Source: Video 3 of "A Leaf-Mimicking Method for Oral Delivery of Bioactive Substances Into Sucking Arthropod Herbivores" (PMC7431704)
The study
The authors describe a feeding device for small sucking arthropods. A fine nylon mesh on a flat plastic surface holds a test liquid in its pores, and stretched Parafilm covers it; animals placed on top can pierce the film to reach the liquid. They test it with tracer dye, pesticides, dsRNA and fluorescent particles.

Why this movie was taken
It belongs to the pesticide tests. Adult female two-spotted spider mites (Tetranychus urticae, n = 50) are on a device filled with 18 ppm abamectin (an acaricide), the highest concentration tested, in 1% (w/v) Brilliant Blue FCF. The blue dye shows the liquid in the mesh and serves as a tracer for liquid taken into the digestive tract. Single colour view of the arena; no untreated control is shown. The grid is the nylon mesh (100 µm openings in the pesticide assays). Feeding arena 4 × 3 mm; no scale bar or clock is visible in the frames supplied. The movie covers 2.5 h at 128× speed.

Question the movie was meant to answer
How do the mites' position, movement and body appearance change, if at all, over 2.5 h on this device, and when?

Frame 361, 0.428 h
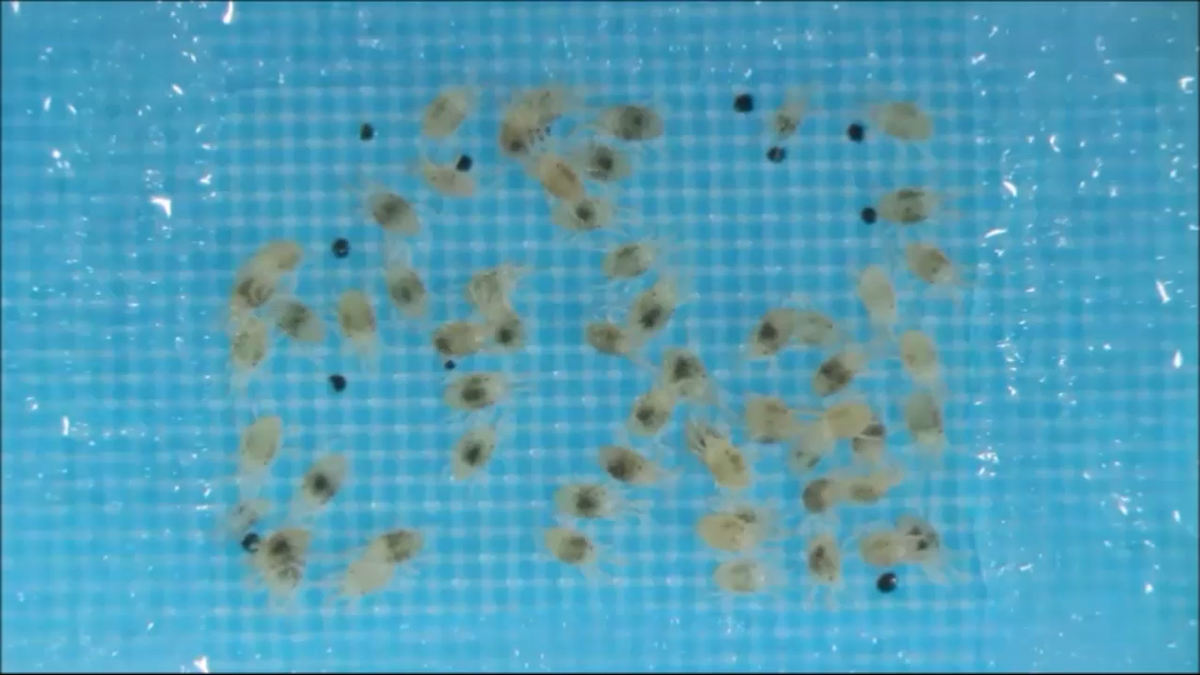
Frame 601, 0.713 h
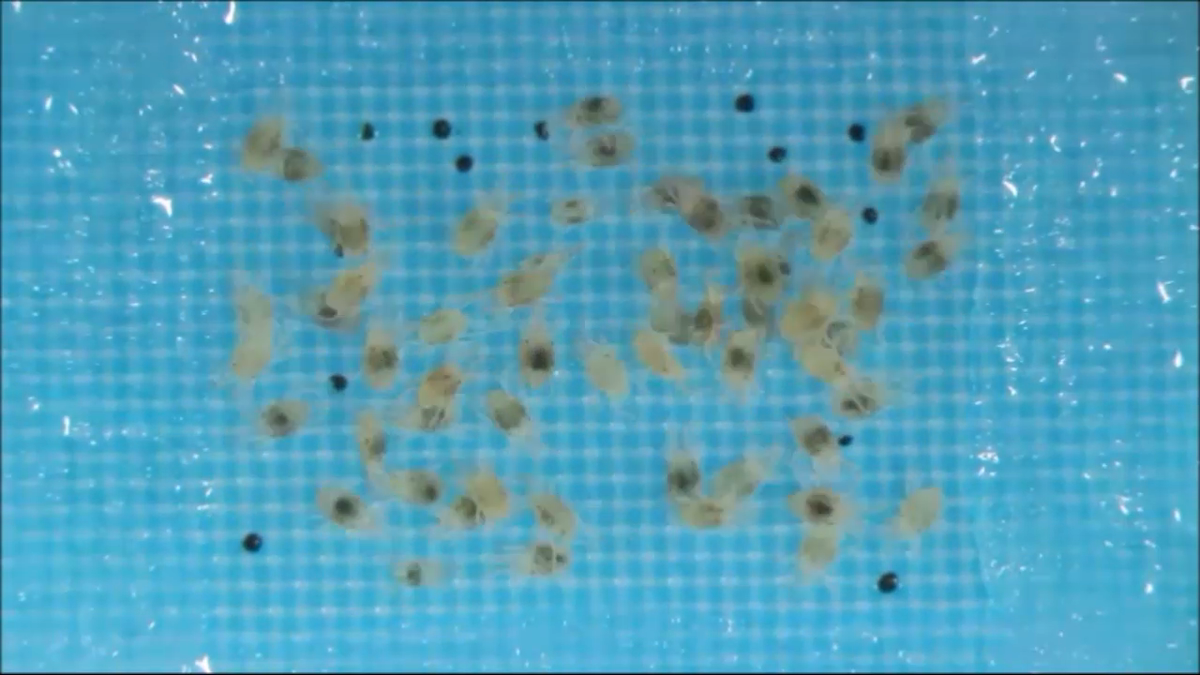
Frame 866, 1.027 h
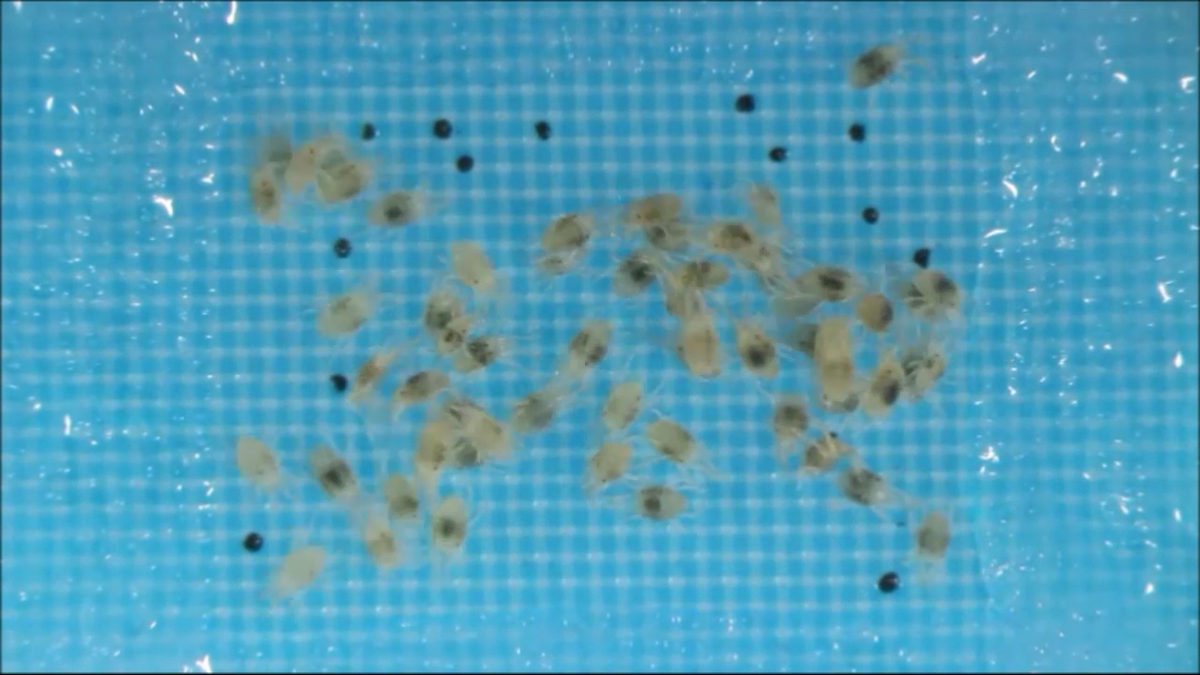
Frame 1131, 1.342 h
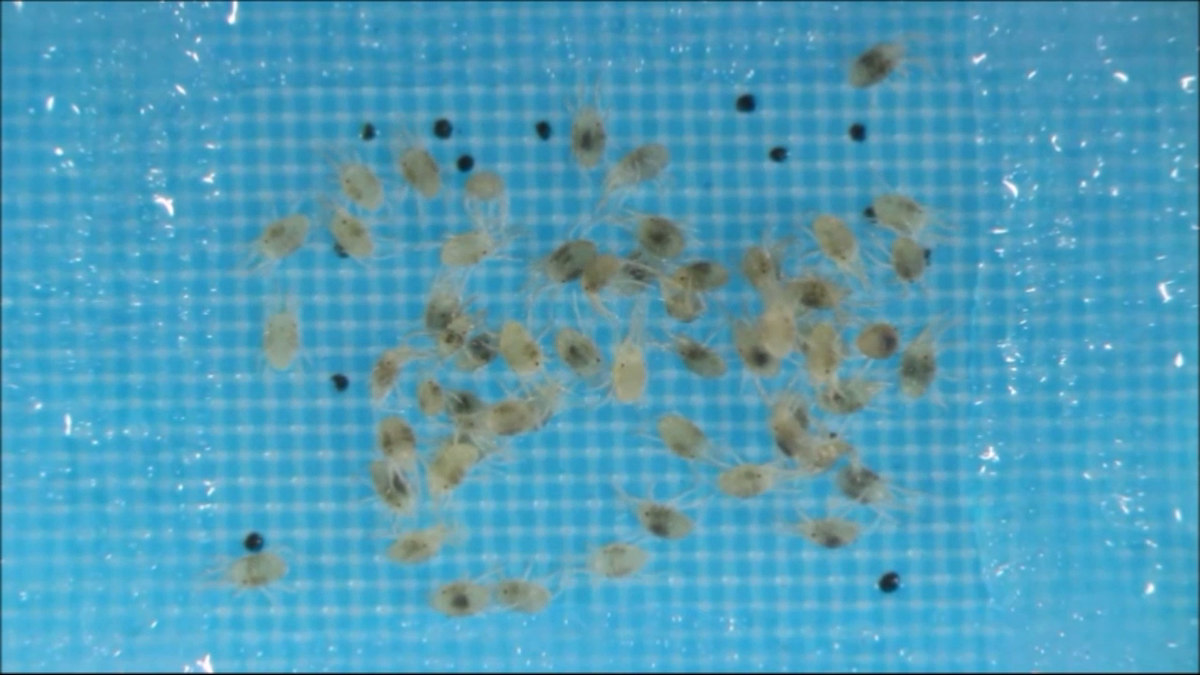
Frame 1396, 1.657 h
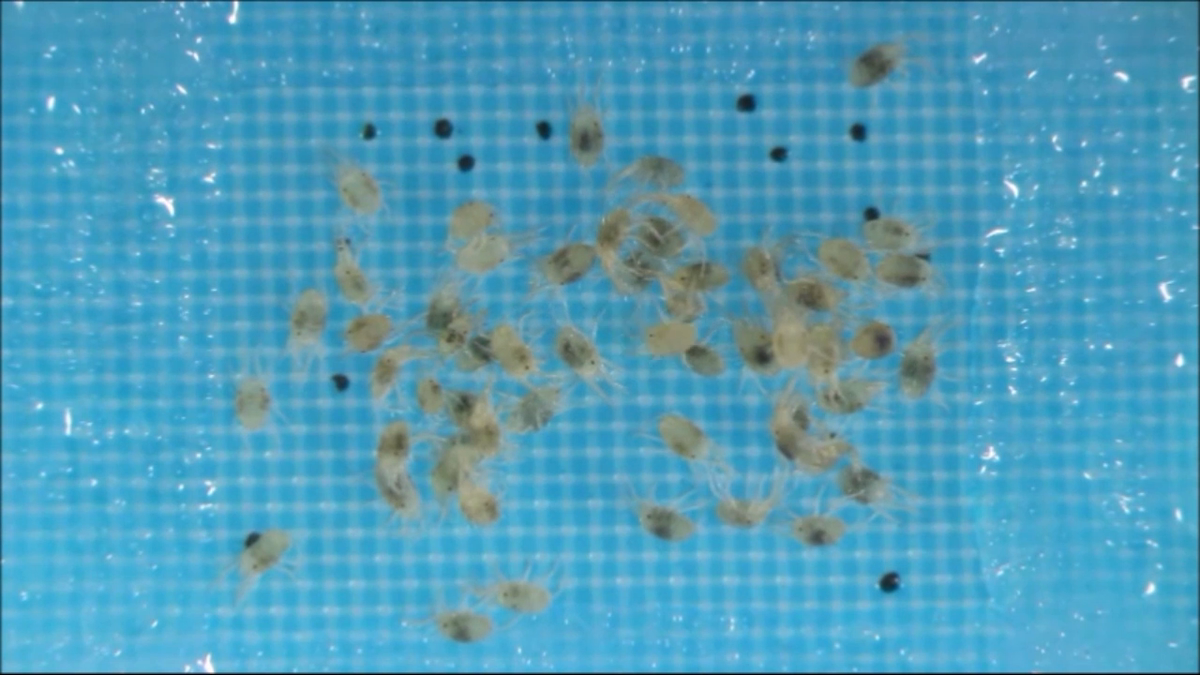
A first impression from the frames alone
Some stationary females seem to turn from brown to grey-green over about 20 minutes, a possible late tracer signal. The held female right of centre looks brown with compact dark gut contents at 0.93–1.00 h. In nearly the same place she looks greyer and greener by 1.21–1.34 h, then stays so. Females above centre seem to show a similar shift (seen in the close-ups, subtle). The final population looks split between tan and grey-green bodies. Brilliant Blue in a yellowish gut could give this hue, so slow ingestion just before arrest is possible (inference). The strongest rival is posture: a mite that sinks against the film lets more dyed liquid show through, while tan mites may be those propped on neighbours. Image compression and focus could also contribute.

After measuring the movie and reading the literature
No clear sign poisoned mites swallowed blue dye
A few stopped mites look slightly greyer-green for a time, but the change is a few per cent, does not hold across the stopped mites, and lacks the strong loss of red that swallowed blue dye gives, so there is no sign of late feeding, although what causes the small shifts was not shown.

Do stopped, abamectin-exposed spider mites turn grey-green between 0.93 and 1.34 h because they swallowed blue tracer? First, the limits: no movie has poisoned mites with and without dye under one light, so low-level ingestion cannot be excluded; and two tests meant to show that posture is the cause did not support it.

What is seen. One tracked female just right of centre looks brownest at about 0.90-0.94 h. She was cooler just before, recovers by about 1 h, partly while turning, then stays flat to 1.34 h. The stills caught the dip. A small second step follows at about 1.34 h, strongest in the gut, without much movement, and it lasts. Over the whole record her gut changes more than her margin. That pattern is what ingestion would predict and it counts against a purely optical account.

Two of five spots in the group above centre turn greener and then turn back; three barely change. Among 22 stationary regions, dark parts become bluer in 4 and less blue in 8, with no net shift. Around the late step, 5 of 30 regions rise and 3 fall, no more than in a control interval. Isolated bodies as a group become less green over the movie.

Does it have the colour of dye? In S2, where mites drink the same dye without acaricide, dyed bodies lose about 26% of red and 8% of green and gain 5% of blue. Her gut shows no clear red loss: +2% red from the turn to 1.34 h and -0.5% to the end. A dose a quarter of the S2 signal should have stood out; a tenth would not. By eye no blue mite is present in the final frame, unlike S2 and Figs 2A and 5.

What is inferred. Fluctuating apparent colour from position, neighbours, background and image processing fits best (about 65%). It is not proven: hue followed body aspect ratio in only 1 of 4 frames, and the walking-mite comparison gave one usable track. A real gut change in a dying mite (20%) or trace ingestion (10%) remains possible for this one female.

The paper reports only death or dying within 2 h and plots mortality. Nothing new is established. Dye extraction per mite, with a dye-only arena under the same light, would settle it.

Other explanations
1. Slow dye ingestion just before arrest (about 10%). For: gut changes more than margin in the held female; the late gut step persists. Against: red does not fall; no net gut gain in 22 regions. Detection limit: a dose of 10% of the S2 dye change would move gut B/R 0.90 to 0.929, within the fluctuations seen, so traces up to that size cannot be excluded; 25% (0.973) or more should stand out (synthetic calculation assuming S2 lighting transfers).
2. Change in the gut itself, such as loss of yellow, spreading of contents or tissue clearing in a dying mite (about 20%). For: gut b* falls about 9 to 6.6 with B up and R flat in the held female; the late step occurs with little movement. Against: not general across stationary regions.
3. Global camera drift (about 5%). Against: empty border steady at R 70-73, G 166-171, B 200-204. Local mesh ratio near the female did vary (2.50 to 2.65).

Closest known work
Nearest: PMC7431704 (source; opened): same device and dye, swallowed dye is strong blue in the midgut; no grey-green shift of poisoned mites reported. PMC6142783 (passages opened): gut anatomy and tracer handling. PMC5501582 (passages opened): blue food dye in the digestive tract after 24-48 h, unpoisoned. PMC6917710 (passages opened): behaviour toward other acaricides, no colour. What is left as new: nothing established.

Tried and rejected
My first draft said the margin changed as much as the gut and that posture was the cause (85%). Re-measurement contradicts the first and leaves the second unproven; both are withdrawn. First tracker lost the female. Positions before about frame 721 are unsafe, and the 721-760 outline is larger, so brightness there is not comparable. Walking-mite null failed (1 track of 6 points). A search for dark bluish objects returned blobs at similar sites across frames, many at the known pellets, not individually identified. Isolated-body masks (B/R <1.35) could miss strongly blue mites; by eye none is blue in the colour-boosted final frame, and 0 of 18 isolated bodies exceed B/R 1.2 at 1.78 h and at the end, though 1 of 15 does at 0.24 h. The idea that abamectin blocked feeding was dropped: few fed mites are expected by 1 h anyway (Fig 2B), and lighting differs.

